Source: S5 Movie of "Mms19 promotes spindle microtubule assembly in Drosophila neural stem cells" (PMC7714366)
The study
The authors examine dividing neuroblasts (neural stem cells) in the brains of third-instar Drosophila larvae, comparing wild type with Mms19P, a loss-of-function mutant with a P-element inserted in the third exon of Mms19, and ask what the gene does in mitosis.

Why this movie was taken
It is the mutant half of a pair; a matching movie shows a wild-type neuroblast. It shows the mitotic spindle of one Mms19P neuroblast in a dissected, living brain. The only colour, green, is EB1::GFP, a protein that binds and tracks the growing plus ends of microtubules, so moving spots report growing tips. Single panel, spinning disk confocal, 100x objective, one image every 500 ms for 1 min (120 frames); the printed clock runs from 00:00 to 00:59 (min:s). Scale bar 5 µm. The exact stage of mitosis is not stated.

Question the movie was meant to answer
How do growing microtubule tips, and the spindle as a whole, behave over one minute in a neuroblast of this genotype?

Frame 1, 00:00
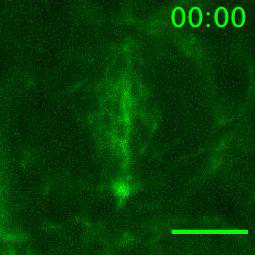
The neuroblast is in mitosis, its microtubules already organised into a roughly bipolar spindle. In fly neuroblasts generally, two centrosomes nucleate most spindle microtubules, with minus ends near the poles and plus ends growing toward chromosomes, the opposite half-spindle or, as asters, the cortex. EB1 binds the newly added, GTP-like lattice at a growing end and leaves as that lattice matures, so each EB1::GFP comet reports a tip adding tubulin; shrinking or paused ends go largely unlabelled. Balanced growth, motors and crosslinkers hold the spindle's shape, and cortical pulling on asters helps align it for asymmetric division. The experiment asks whether losing Mms19 changes tip growth or spindle stability.

Here EB1 is concentrated at one compact focus, probably a centrosome where many young microtubules start growing. From it a dense bundle runs along the spindle axis, while fainter fibres bow outward around darker spaces, where chromosomes may lie. The opposite end, about 9 µm away, tapers to a weak focus: that pole may nucleate less, or lie partly outside the optical section. Few astral tips are evident. The fusiform outline suggests prometaphase or metaphase, but chromosomes are unlabelled, and one still cannot give growth speed or direction.

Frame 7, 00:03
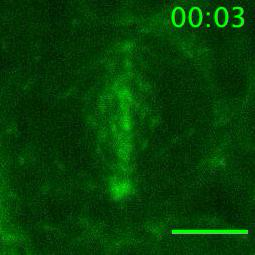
The spindle holds its overall form while the growing tips within it turn over. Its poles stay about 9 µm apart on the same axis, yet EB1 redistributes along the fibres: the axial bundle broadens in the half nearer the strong pole, and the bowed outer fibres now look more like separate spots. EB1 dwells only seconds on any stretch of lattice, so new tips can replace old ones without the spindle lengthening. Comets are too crowded here for me to follow one or give a speed.

The strong pole spreads from a compact focus into a wider patch, while the short tail on its outer side fades steadily. The tail was probably a few astral microtubules that stopped growing or left the optical section; a slight tilt or drift of the centrosome could also reshape the pole. The opposite focus becomes slightly clearer, supporting a second, weaker pole. Three seconds of stable length says little yet about a mutant defect.

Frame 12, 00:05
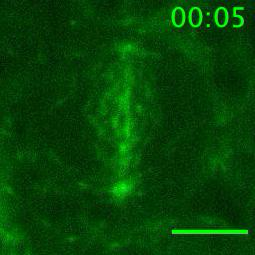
The spindle keeps its length and axis while its microtubules keep turning over, and both poles now show that they nucleate. EB1 builds at the weaker pole into a distinct focus with a faint fibre reaching sideways, which makes a second active centrosome more likely. The stronger pole tightens again, so its earlier widening was probably transient tip turnover or a small focal shift.

Beside that stronger pole, a spot appears and creeps outward by about 0.3 µm in 2 s. It is probably an astral plus end growing toward the cortex, at very roughly 0.15 µm/s, though one short track cannot reveal a mutant defect.

Inside the spindle, the axial bundle narrows and extends as a thread toward the weaker pole. One spot beside it brightens while advancing about 0.4 µm away from the stronger pole in 2.5 s, near 0.15 to 0.2 µm/s, then slows and begins to dim by the equator. It is probably a growing tip that stalls there, perhaps at a kinetochore, though with chromosomes unlabelled I cannot tell. The steady pole spacing gives no sign of anaphase elongation.

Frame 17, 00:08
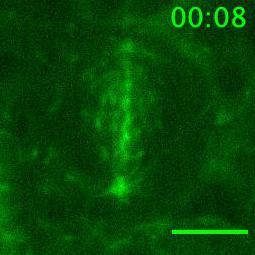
The neuroblast now shows individual microtubule tips growing from its stronger pole, both outward into the cytoplasm and inward along the spindle. The astral EB1 comet beside that pole moves farther away, covering about 0.8 to 0.9 µm in 2.5 s. That is roughly 0.3 µm/s, so the earlier 0.15 µm/s was probably low, being based on one short displacement.

Along a bowed outer fibre, another comet advances about 0.5 to 0.6 µm toward the spindle's middle, at just over 0.2 µm/s. Fainter spots flank the axial bundle nearer the same pole and edge the same way, as expected for plus ends growing from a centrosome. So tips still polymerise without Mms19, but two tracks cannot show whether their speed is normal.

A side strand merges into the axial bundle, and EB1 thins between that bundle and the stronger pole, probably because fewer tips were growing there. The poles stay about 9 µm apart, again with no sign of elongation.

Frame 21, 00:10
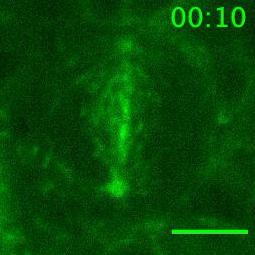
The stronger pole keeps feeding growing microtubules into both the spindle and the cytoplasm. Its astral EB1 comet moves on by roughly 0.6 to 0.9 µm in 2 s, so growth continues at about 0.3 to 0.4 µm/s. Comets flanking the axial bundle on both sides also move away from that pole, at roughly 0.25 to 0.3 µm/s. More tracks now agree, which strengthens the case that these are plus ends growing from a centrosome, though only the wild-type movie can show whether the rate is normal.

Other tips lose EB1. The comet on the bowed outer fibre slows and dims, probably by pausing, switching to shrinkage or leaving focus; contact with an unseen chromosome is possible. The weaker pole's sideways fibre fades too. The thread toward that pole weakens and spreads, while a faint fibre re-enters the gap beside the stronger pole, perhaps newly nucleated tips.

The poles stay about 9 µm apart, so tip turnover is not changing spindle length.

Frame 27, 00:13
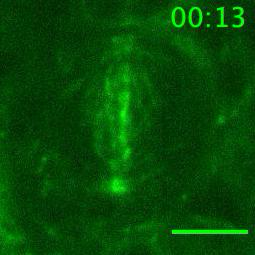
The neuroblast keeps renewing tips inside a spindle of constant length, and growth from both poles now meets on the axial bundle. The stretch that was brightest, in the stronger pole's half, edges about 0.2 µm toward the equator by 00:11 and then loses its lead. A second stretch, just on the weaker pole's side of the equator, becomes the brightest and creeps about 0.3 µm in 3 s the other way, near 0.1 µm/s. The brightest point therefore jumps more than 1 µm without any single group of tips travelling that far. The creeping stretch fits slow plus ends from the weaker pole, though a sliding bundle would look similar.

Behind it, EB1 gathers into a separate spot at the bundle's end nearest the stronger pole, which moves only about 0.2 µm. On the narrower side, the astral comet grows on to about 4.3 µm from the pole, still near 0.3 µm/s, then fades by 00:13 as it pauses, shrinks or leaves focus.

Bowed fibres become clearer on both sides, so growth is not confined to the axis. The weaker pole spreads and dims, perhaps from fewer new tips or a focal shift. Pole spacing remains about 9 µm.

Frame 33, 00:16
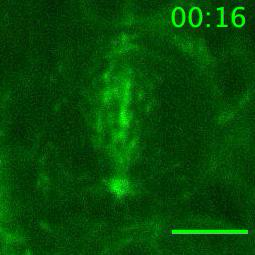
The stronger pole is sending new growth into a spreading fan of fibres, while EB1 on the axial bundle keeps creeping the opposite way. The spot that crept near that pole now advances about 0.6 to 0.7 µm in 3 s, roughly 0.2 µm/s. It veers away from the axis and dims, so it was probably a growing tip, or a small group, starting along a bowed fibre. Behind it, EB1 fills the gap beside the pole, consistent with newly nucleated microtubules.

The brightest axial stretch moves about 0.3 µm toward the stronger pole, near 0.1 µm/s, and reaches the equator. The same slow, steady drift over about 6 s fits plus ends growing from the weaker pole along overlapping fibres. A whole bundle sliding that way would look alike, because only tips are marked.

Flanking fibres resolve into separate spots in the half nearer the weaker pole, which sharpens again, so its dimming was transient. Pole spacing remains steady, with no anaphase elongation.

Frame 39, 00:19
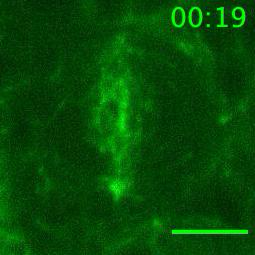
The stronger pole goes on feeding growing microtubules into the spindle, and the axial bundle closes up into a continuous rod of EB1. The separate spot between the bundle's brightest stretch and that pole stays in place, then joins the bundle around 00:17 to 00:18. The brightest stretch, which had been creeping away from the weaker pole, now halts at the equator. Its tips may have stalled there or met tips arriving from the stronger pole, since opposed growth would overlap at this level.

The comet that veered off the axis continues along its bowed fibre by about 0.5 µm in 2.5 s, roughly 0.2 µm/s, and fades. On the opposite flank a new spot brightens at the end of a strand from the same pole, so growth enters both sides of the fan, though this spot barely moves.

Between that flank and the rod, fibres now outline a dark space just under 1 µm long, possibly a chromosome excluding microtubules. The weaker pole blurs, leaving its exact position uncertain by about half a micrometre, but no clear elongation appears.

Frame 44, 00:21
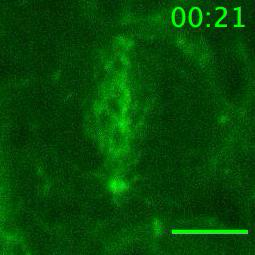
The spindle shifts its visible growth away from the axial rod, and the weaker pole again shows nucleation. EB1 along the rod becomes uneven: its brightest stretch dims and resolves into a spot beside a longer strand. The spot lies about 0.3 to 0.4 µm nearer the stronger pole than the stretch did, so it may be the same slow tips now past the equator, or new ones brightening just ahead of them. Near the stronger pole, the fibres just inside the spindle also thin while EB1 stays dense at the pole itself, so fewer tips probably occupy that stretch now.

At the weaker pole, EB1 gathers back into a focus and separate spots appear just inside it from about 00:20. They may be plus ends from that centrosome, but they barely move, so their direction is unproven.

The dark space beside the rod persists, and fibres split around a second one nearer the stronger pole. Persistence favours excluding objects, possibly chromosomes, over chance gaps between comets. The poles remain roughly 9 to 9.5 µm apart, without sustained elongation.

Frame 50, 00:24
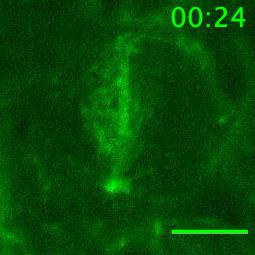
Both poles feed the axial fibres, and the rod recovers a nearly continuous EB1 coat. In the weaker pole's half, a faint stretch that started just inside that pole advances about 0.5 µm toward the equator in 3 s, near 0.15 µm/s, so plus ends are growing away from it. The brighter spot just past the equator stays within about 0.2 µm until roughly 00:23, then blends in as EB1 fills the stretches around it. Its tips may be held or replaced there while others travel in.

Faint strands fan sideways from the stronger pole around 00:22 to 00:23, probably short-lived asters, and EB1 thickens in the thinned stretch just inside the spindle. The pole's focus then broadens sideways; new tips leaving the centrosome could do this, as could a small tilt.

The dark space nearer the stronger pole closes by 00:24, so my chromosome reading there is weaker; it may have been a gap between fibres. The one beside the rod remains. Pole spacing holds near 9 to 9.5 µm, so the mutant spindle still shows no elongation or collapse.

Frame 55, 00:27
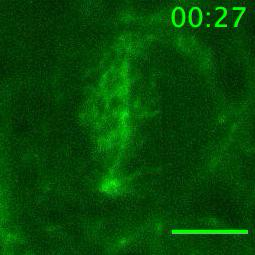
The neuroblast now sends microtubules sideways out of its spindle as the axial rod loses its even EB1 coating. From the stronger pole, a thin astral fibre shows by 00:25 and sharpens until it reaches about 3 µm into the cytoplasm, toward the wide side of the cell. A second strand leaves the spindle's middle on that side and becomes clear by 00:26. It is probably a microtubule growing past the equator and splaying outward, though its origin is hidden. Neither has a comet clean enough for a speed.

On the rod, EB1 gathers by 00:25 into a spot near the equator and stays put for about 2 s, suggesting tips held or renewed at one site. Farther along, in the weaker pole's half, another stretch moves about 0.5 µm toward the equator in 2.5 s, near 0.2 µm/s, so that pole keeps supplying growing ends. Fibres there open into a mesh around several dark gaps; the gap beside the rod persists, keeping a chromosome plausible.

The stronger pole becomes compact again, so its broadening was transient. The weaker pole turns diffuse, leaving spacing near 9 to 9.5 µm, with no clear elongation.

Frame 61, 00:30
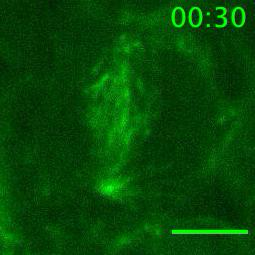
The weaker pole goes on driving growth into its own half of the spindle, now on the outer fibres as well as the rod. EB1 there resolves into distinct spots, and from 00:28 a streak just over 1 µm long brightens on the outer fibres of one flank. It creeps outward by about 0.3 µm, the direction expected for plus ends leaving that pole, though its shifting outline prevents a reliable speed. On the rod, the stretch in the same half also continues toward the equator, by about 0.3 µm.

From the other end, a small comet on the wide-side flank moves about 0.6 µm away from the stronger pole in 2 s, roughly 0.3 µm/s, matching earlier tracks. The astral fibre and the equatorial side strand both fade, so they were short-lived or left focus, while the stronger pole fans into a wedge.

The rod's stationary spot disperses, and the rod frays into strands toward the stronger pole. The persistent dark gap beside it blurs away, weakening my chromosome reading. Pole spacing stays near 9 to 9.5 µm.

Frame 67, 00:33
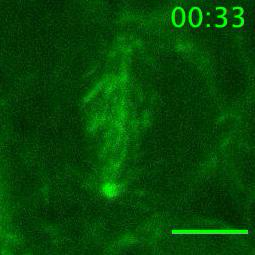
The weaker pole's half of the spindle now gives its clearest outer growth track. On the outer flank, the EB1 streak lengthens to nearly 2 µm and its leading end advances about 0.7 µm in 3 s, away from that pole and outward. That is roughly 0.25 µm/s, similar to tips from the stronger pole, and it strengthens the case that both poles supply plus ends without Mms19. The length suggests several staggered tips on a bundle rather than one comet.

From the stronger pole's side, a strand splays off the axial rod, and its EB1 shifts more than 1 µm to the wide-side flank, where it becomes a loose cluster of spots. A second cluster sharpens on the opposite flank but barely moves. Tips may be slowing near unseen chromosomes at the equator.

The stronger pole's wedge collapses to a compact focus by about 00:32 as its sideways strands fade, probably astral tips that left or stopped. Pole spacing stays near 9 to 9.5 µm.

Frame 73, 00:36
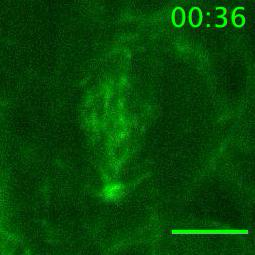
The stronger pole sends a new astral microtubule into the cytoplasm while growth inside the spindle breaks into many separate sites. A short sideways strand visible by 00:34 lengthens toward the cell's wide side and reaches nearly 3 µm from the pole by 00:36. Its end gains about 1 µm in 2 s, faster than earlier tracks, but the tip is faint and part of the fibre may have swung into focus, so I would not treat that as a growth speed.

On the opposite flank, the long EB1 streak from the weaker pole dims and fragments by about 00:34 without advancing clearly; its staggered tips probably paused, shrank or left focus. An inner strand between it and the rod keeps going, its EB1 advancing about 0.4 µm toward the equator in 3 s, near 0.15 µm/s. The rod splits into spots; one, about 1 µm from the equator toward the stronger pole, stays put for roughly 2 s, so tips may be renewed or held there. Fibres part around a small gap beside it.

The weaker pole loses its focus to a thin, hooked fibre and holds less EB1 than before, leaving spacing uncertain near 9 to 9.5 µm, with no clear elongation.

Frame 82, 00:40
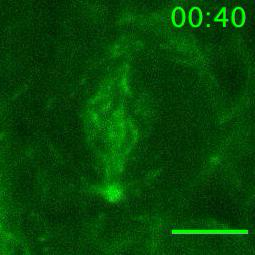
The astral microtubule from the stronger pole keeps growing as its older lattice sheds EB1. By 00:40 the segment next to the pole has faded, leaving a separate streak about 1 µm long whose outer end has advanced roughly 0.6 µm in 4 s. That is about 0.15 to 0.2 µm/s, or less if the fibre tilted, so the previous interval's 1 µm gain was probably mostly fibre coming into focus.

The weaker pole also sends growth down the rod: from about 00:38 a bright tapered stretch in its half moves about 0.5 µm toward the equator in 2.5 s, near 0.2 µm/s. Nearer the other pole, the spot held on the rod disperses by 00:37 and EB1 spreads into a smoother column, presumably many unsynchronised tips. On the outer flank near the equator, a short streak appears by 00:37 and shifts only about 0.2 µm by 00:40. On the wide side a bowed fibre sharpens from 00:39, enclosing a narrow gap. Tips may be held at kinetochores there, but bundled growth would look alike.

The weaker pole's hooked fibre gives way to a loose patch about 9 µm from the stronger pole, without elongation.

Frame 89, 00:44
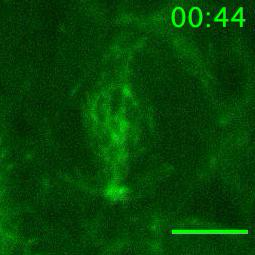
The stronger pole now shows astral growth on both sides. The detached EB1 streak heading into the cell's wide side advances another 0.7 to 0.8 µm in about 4 s, near 0.2 µm/s, reaching about 4 µm from the pole while dimming; newer EB1 fills in behind it. Opposite, a short tail becomes a fibre over 3 µm long by 00:43 to 00:44, probably astral growth, perhaps aided by tilt. The pole itself widens sideways.

The weaker pole also still supplies tips: the bright rod stretch in its half moves another 0.5 µm toward the equator, near 0.15 µm/s, with a thin strand splaying ahead of it on the wide side. From the stronger pole's half, spots condense out of the smooth column and move about 0.5 µm toward the equator in 2.5 s, roughly 0.2 µm/s, so growth from the two poles converges. A dark gap opens between the converging strands, possibly a chromosome. The bowed wide-side fibre fades by 00:42, weakening my suggestion that kinetochores held its tips. A loose patch keeps the spacing near 9 µm.

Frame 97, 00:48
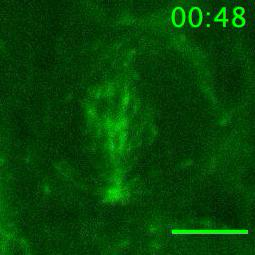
The neuroblast's astral microtubules keep growing toward the cell edge after their older lattice near the stronger pole has shed EB1. The wide-side comet advances another 1.2 to 1.3 µm in about 4 s, roughly 0.3 µm/s, and is now about 5 µm out, so one tip has sustained growth for over ten seconds without Mms19. On the opposite side, the fibre's inner part fades and leaves a faint outer patch about 4 µm out, as expected if only its tips are still growing.

The stronger pole narrows as EB1 fills a stem just inside the spindle from 00:45, probably newly started tips. Farther along, the converging spots stop near the equator and give way by 00:47 to two parallel strands around a small gap. The rod stretch in the weaker pole's half slows to about 0.5 µm in 4 s.

The intervening strand fades as the dark gap near the equator widens, so a chromosome there remains uncertain. The weaker pole itself is now faint: its region holds about half the EB1 it had at 00:22, while the stronger pole is undimmed. Fewer tips there, or that pole tilting out of the section, could explain this. A faint focus about 9 µm out is all that marks its place.

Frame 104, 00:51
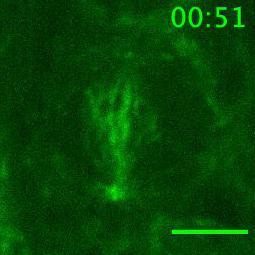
The neuroblast's strong pole now feeds growth through its axial stem, while its astral tips follow different fates. On the narrower side, the faint EB1 patch advances about 0.6 to 0.8 µm farther from the pole in 3 s, roughly 0.2 to 0.25 µm/s, reaching about 4.4 µm. This supports astral growth. The long-lived comet on the wide side stands still for about a second and then fades by 00:50; it probably stopped growing, and cortical contact is unproven.

EB1 extends the stem into the two parallel strands by about 00:50, most likely a fresh wave of tips, since its pattern moves away from the pole at close to 0.2 µm/s. The gap between those strands narrows as it does so, suggesting shifting fibres, not a fixed obstacle. A short strand appears beside the pole by 00:51, perhaps new astral growth.

The weaker half comes apart: its ring of fibres opens into splayed strands that end about 7 µm from the stronger pole, and EB1 in the weaker pole's region falls to about 40% of its 00:22 level. That pole may be nucleating little or lie outside the section; a faint spot about 9 µm out cannot settle it.

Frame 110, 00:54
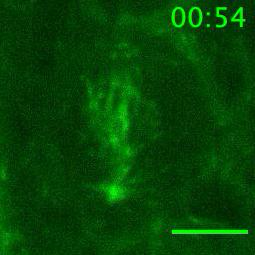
The stronger pole's axial supply bends and breaks into spots that keep moving outward, while its astral growth continues. EB1 on the stem gathers by 00:53 into a spot about 2.7 µm from the pole. It gains about 0.3 µm of distance in 3 s, and a second spot leaves the pole behind it, so the stem's EB1 as a whole still travels away from the pole at close to 0.2 µm/s. The stem also bows toward the wide side, shifting the first spot sideways by about half a micrometre. Tips are probably growing along a flexible bundle, with fewer of them between the spots.

On the narrower side, the short strand beside the pole extends by about 0.7 µm in 3 s, near 0.25 µm/s, supporting it as astral growth.

The two parallel strands blur together at their base, while one keeps a bright stretch near the equator that barely advances. An outer strand on the narrower side reaches almost 1 µm farther toward the weaker pole, but too faintly for a reliable speed. The weaker half still ends in open strands, with a few faint spots 9 to 9.5 µm out where its pole should be, so spacing cannot be measured well.

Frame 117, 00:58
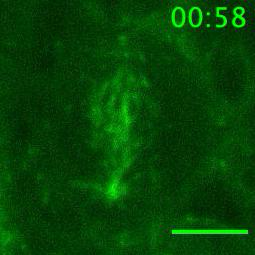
The stronger pole sustains astral growth to the end of the recording and refills its axial stem. On the narrower side, the tip of the astral fibre advances roughly 0.9 µm in 3.5 s, near 0.25 µm/s, reaching almost 3 µm from the pole. The pole itself narrows and EB1 joins the patchy stem into a slanting strand. The second spot along it moves about 0.4 µm away from the pole in 2.5 s, to about 2 µm out by 00:57, then stops and blends in.

The spot ahead of it disperses early, and the two strands become a mesh. In the weaker half, the outer strand on the narrower side loses its far end, while fibres arch inward, probably converging toward a pole again. They end well short of a faint focus almost 10 µm from the stronger pole, so it is unclear which marks the weaker pole.

Over nearly a minute, this Mms19P spindle keeps growing tips and a two-ended form, but its weaker end has dimmed, opened and partly closed; the wild-type movie must show whether that is abnormal.

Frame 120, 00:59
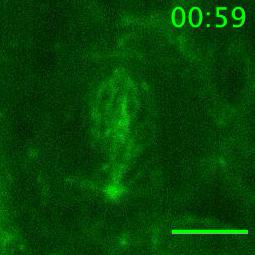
The stronger pole keeps its astral microtubule growing in the last 1.5 s. Its tip on the narrower side advances about 0.4 µm, near 0.25 µm/s, and reaches just over 3 µm from the pole. Inside the spindle, the slanting stem spreads into a broader fan of strands, probably as tips start along several fibres. A spot appears at the fan's narrower-side edge, too late to track.

The axial rod's brightest EB1 shifts toward the stronger pole, concentrating at a spot that was already bright while the rest of the rod dims. That resembles tips renewing locally more than a comet travelling from the weaker pole.

The weaker half's fibres now arch clearly to an apex about 8 µm from the stronger pole, about 1 µm beyond where its open strands ended at 00:51, while the focus farther out fades. The weaker end has therefore regained a pole-like shape, either because fibres there refocused or because they came back into the section. The spindle stays bipolar, with no anaphase separation evident.

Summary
The neuroblast holds a bipolar mitotic spindle by constantly replacing its growing microtubule tips. EB1::GFP marks only young plus ends, so its signal shifts within seconds while the spindle persists. The stronger pole, probably a centrosome, stays EB1-rich throughout. It feeds a dense axial rod, bowed outer fibres and a few asters. The weaker pole supplies tips too: throughout most of the minute EB1 in each half moves away from its own pole, so growth converges on the equator. On the rod, one stretch creeps from the weaker half past the equator at about 0.1 µm/s between 00:04 and 00:22, and a brighter one runs from 00:38 to 00:48. Some spots near the equator do stand still for 2 to 3 s. Astral comets grow from the stronger pole at 00:04 to 00:12 (to about 4.3 µm), at 00:36 to 00:48 (to about 5 µm, then it stops and fades) and at 00:51 to 00:59. Pole spacing stays near 9 to 9.5 µm while both poles can be seen. After about 00:33 the weaker pole dims, reaching about 40% of its 00:22 level by 00:51, when its fibres splay open about 7 µm from the stronger pole. By 00:59 they arch to an apex about 8 µm out. No anaphase elongation is evident, nor collapse of the spindle as a whole.

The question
The movie answers this partly. In this Mms19P neuroblast, tips keep polymerising from both poles, with brighter and more astral growth at the stronger one. Usable tracks run at roughly 0.1 to 0.3 µm/s on the rod and 0.15 to 0.3 µm/s for most asters. The spindle stays bipolar but uneven, with one compact pole and one diffuse pole that weakens (compare 00:10, 00:22 and 00:51). In the companion wild-type movie the two poles are about equally bright, and neither outshines the spindle body. EB1 moves there at about 0.2 to 0.27 µm/s, against 0.15 to 0.2 µm/s here, but mostly toward the nearer pole, as if crossing from the other half. The two cells may therefore be at different stages. Slower growth and unequal poles in the mutant are suggested, not shown; that needs many stage-matched cells.

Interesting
The poles differ strongly. Unequal nucleation of astral microtubules by the two centrosomes is known in fly neuroblasts (PMC4554919). It could explain this, as could poor focusing of one pole, centrosome detachment or spindle tilt. Tilt could also explain why the weaker pole dims while the stronger does not. I am confident of the difference in this section, not its cause. Z-stacks with centrosome, tubulin and polarity markers in both genotypes would separate these.

Most EB1 on the rod travels, yet spots near the equator stay put for about 2 s (00:25 to 00:27, 00:35 to 00:37). Tips may be held at kinetochores, or opposed growth may stall where fibres overlap. The slow creep of about 0.1 µm/s across the equator could also be bundle sliding. I am fairly sure of the movements, unsure of the mechanism. Kinetochore labelling, photoactivated tubulin to report sliding, and depleting augmin, which nucleates microtubules from existing ones, would test this.

The stronger pole sits about 0.7 µm farther toward the cell's narrower side at 00:27 than at 00:00, then partly returns, while the rod hardly moves. Unbalanced astral forces could rock it; drift or tilt is possible, so confidence is low. Tracking centrosomes in 3D, with astral laser cuts or reduced dynein, would test it.

